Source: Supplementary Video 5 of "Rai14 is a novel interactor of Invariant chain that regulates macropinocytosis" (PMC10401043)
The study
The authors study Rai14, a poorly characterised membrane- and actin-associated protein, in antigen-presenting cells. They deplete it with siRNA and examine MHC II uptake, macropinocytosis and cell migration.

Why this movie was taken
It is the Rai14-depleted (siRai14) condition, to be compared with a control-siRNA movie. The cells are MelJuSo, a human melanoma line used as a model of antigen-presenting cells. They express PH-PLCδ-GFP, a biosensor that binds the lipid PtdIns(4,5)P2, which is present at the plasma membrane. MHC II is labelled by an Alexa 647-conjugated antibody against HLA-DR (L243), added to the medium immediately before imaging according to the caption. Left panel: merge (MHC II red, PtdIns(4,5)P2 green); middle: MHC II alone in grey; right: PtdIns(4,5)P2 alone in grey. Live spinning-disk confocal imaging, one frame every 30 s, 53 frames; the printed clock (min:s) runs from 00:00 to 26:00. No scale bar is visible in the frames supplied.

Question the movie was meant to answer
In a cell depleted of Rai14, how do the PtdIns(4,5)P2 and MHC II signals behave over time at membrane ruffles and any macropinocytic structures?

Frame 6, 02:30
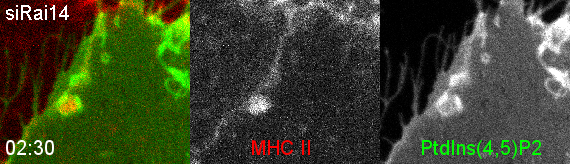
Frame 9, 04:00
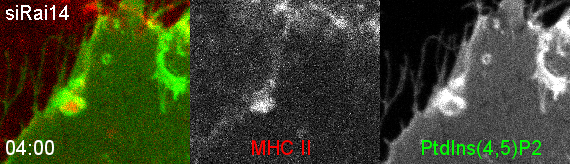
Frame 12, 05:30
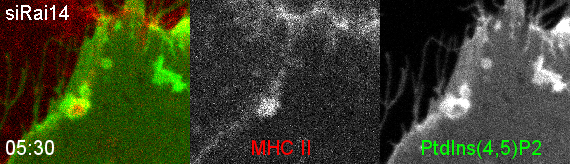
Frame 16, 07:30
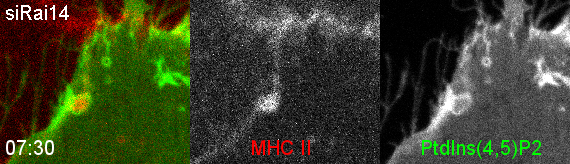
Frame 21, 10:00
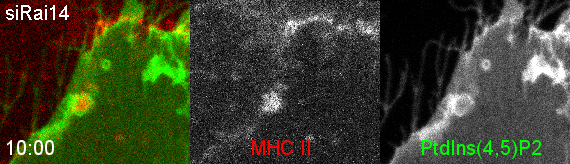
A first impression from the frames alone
MHC II-rich compartment keeps a PtdIns(4,5)P2-positive boundary for about 25 minutes. Seen: from about 01:00 to 26:00 the compartment stays MHC II-rich. PH-PLCdelta-GFP stays above cytosolic signal at its boundary, with dips (16:30, 20:30) that recover. It narrows, grows a stalk, lies against the margin and rounds up without losing the sensor. Known: in other cells PtdIns(4,5)P2 falls around macropinosome closure. Inference: the structure is either a cup or crease that never closes, or a sealed vesicle in which PtdIns(4,5)P2 turnover has stalled. Repeated rejoining with ridge and stalk favours a cup held before scission, a distinct arrest point. One cell cannot assign this to Rai14 loss.

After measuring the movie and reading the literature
Unclosed-looking uptake pocket keeps its surface lipid
In one Rai14-depleted cell, one pocket at the cell edge kept the surface lipid PtdIns(4,5)P2 in all 53 frames (26 minutes), while one pocket in the control movie lost it within about two minutes; the source paper already shows and counts this.

Two things cannot be tested here: whether the pocket is open to the outside, and whether loss of Rai14 caused its behaviour. There is one Rai14-depleted cell, one optical plane and no quencher.

When a cell closes a cup of membrane into a macropinosome, PtdIns(4,5)P2 normally drops from the new vesicle. The first reader saw one MHC II-rich body that never lost this lipid. The pixels agree: in 53 of 53 frames the cytosol-facing rim stayed at 1.96 times cytosol or more, and its rim-to-outside ratio (1.46-2.12) exceeded all 150 blank positions fitted identically (maximum 1.27). Bleaching is slight and there are no duplicated frames.

The measurement can also see loss. One MHC II-positive cup in the control movie fell from 2.3-2.9 times background to 0.93 between 03:00 and 05:00 while still carrying MHC II. Comparison is therefore one compartment against one.

Why does the lipid stay? A narrow neck towards the margin is visible in frames 28-33, so a pocket still continuous with the plasma membrane is the simplest account. Two results weigh against certainty. A brightness-path test linked the body to the margin in 53 of 53 frames, but also linked a small ring that looks separate, though more weakly in 46 of 53. And that small ring kept the lipid sensor throughout, so retention alone does not show an unclosed cup; stalled lipid turnover remains possible.

One further detail: MHC II fills the ring instead of lining it, in 48 of 51 scorable frames, with a hollow MHC II ring in 2. A smaller control cup shows a hollow MHC II ring. Material from a neighbour might sit inside, but clumped antibody, inner folds, out-of-focus membrane or display saturation could look the same. My earlier, larger value came from a biased fit and is dropped.

The finding itself is in the source paper. Fig. 4B shows this very structure at seven times up to 25:30; the legend says PtdIns(4,5)P2 persists at the cup, and Fig. 4C counts about 30% of depleted against 14% of control cells. The authors also infer failed closure. The 14% shows that persistence is not unique to Rai14 loss. Figs 2 and 3 and Supplementary Fig. 2 concern uptake, not this lipid. Methods and caption disagree on antibody timing. Unclosed cups have been shown directly in macrophages, and lipid retention on vacuoles is known after PI3K inhibition or OCRL/IPIP27 loss. Interest as a new finding is low.

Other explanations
1. Sealed vesicle with stalled PtdIns(4,5)P2 turnover, about 20%. For: second ring keeps the sensor 53/53 while looking free of the margin. Against: neck and ridge on the main body.
2. Membrane wrapped around MHC II-bearing material (neighbour-cell protrusion or debris), about 20%; could also be unclosed. For: MHC II centre-filled in 48 of 51 scorable frames, while in Video 3 (one ring, 6 frames) MHC II is hollow at 0.54-0.72 and in Video 4 (one cup, 3 frames) at 0.77-0.91. The Video 3 ring was located on MHC II itself, so only Video 4 is an independent control. Bright ruffles of this cell carry little MHC II (43-58 against 177-201), and signal outside is about 46. Against: 2 of 51 frames show a hollow MHC II ring and 1 is intermediate; aggregated antibody, inner folds, out-of-focus membrane or nonlinear display could fill the centre (11-32% of core MHC II pixels saturated in sampled frames); the neighbour is not labelled separately.
3. Ordinary fold unrelated to Rai14, about 5%. For: about 14% of control cells also score positive in Fig. 4C; control Video 4 keeps an MHC II bulb on a faint stalk 27/27 frames (bulb GFP about 1.2-1.75 x surround).
4. Noise, bleaching, splice or saturation: rejected as causes of the GFP rim.

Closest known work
Nearest: PMC10401043 (source, opened): same cell, same claim, with population counts; openness and lumenal MHC II are not addressed in the passages read. PMC8203412 (opened): RAW264 premacropinosomes shown unclosed by FM4-64, many never becoming macropinosomes; it has the openness test missing here, but uses photoactivated Rac1 and Rab10. PMC4179697 (opened): PtdIns(4,5)P2 falls at closure, PI3K inhibitors block closure; review, not Rai14. PMC13500832 (opened): PLCdelta-PH retained on macropinosome-derived vacuoles after PI3K inhibition; drug, 24 h. PMC6408333 (opened): PtdIns(4,5)P2 on vacuoles after IPIP27/OCRL loss; Drosophila cells, cytokinesis. PMC4283639 (not opened; abstract): intercellular MHC II transfer, relevant to rival 2 only. Left as new: only the untested detail that MHC II fills the ring in this one compartment.

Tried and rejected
Bleaching, splicing, saturation and noise as causes of the rim. Videos 2 and 3 as repeats: Rai14-GFP, no lipid sensor. The first null used a coarser grid than the data (maximum 1.23); rerun with the identical fit (1.27), same conclusion. The first hollow measure (MHC II core/rim 2.3) is withdrawn: many fits sat at the 11 px radius limit and centres were searched near the MHC II centroid; the GFP-only fit gives 1.64. The margin-link test failed as a proof of continuity because the small ring also passed. Frame 44 fits poorly (53% of arc). Control-cup tracking after frame 17 jumps and is ignored. Among Rai14 search hits I saw no other macropinosome-closure report; other searches gave different systems.

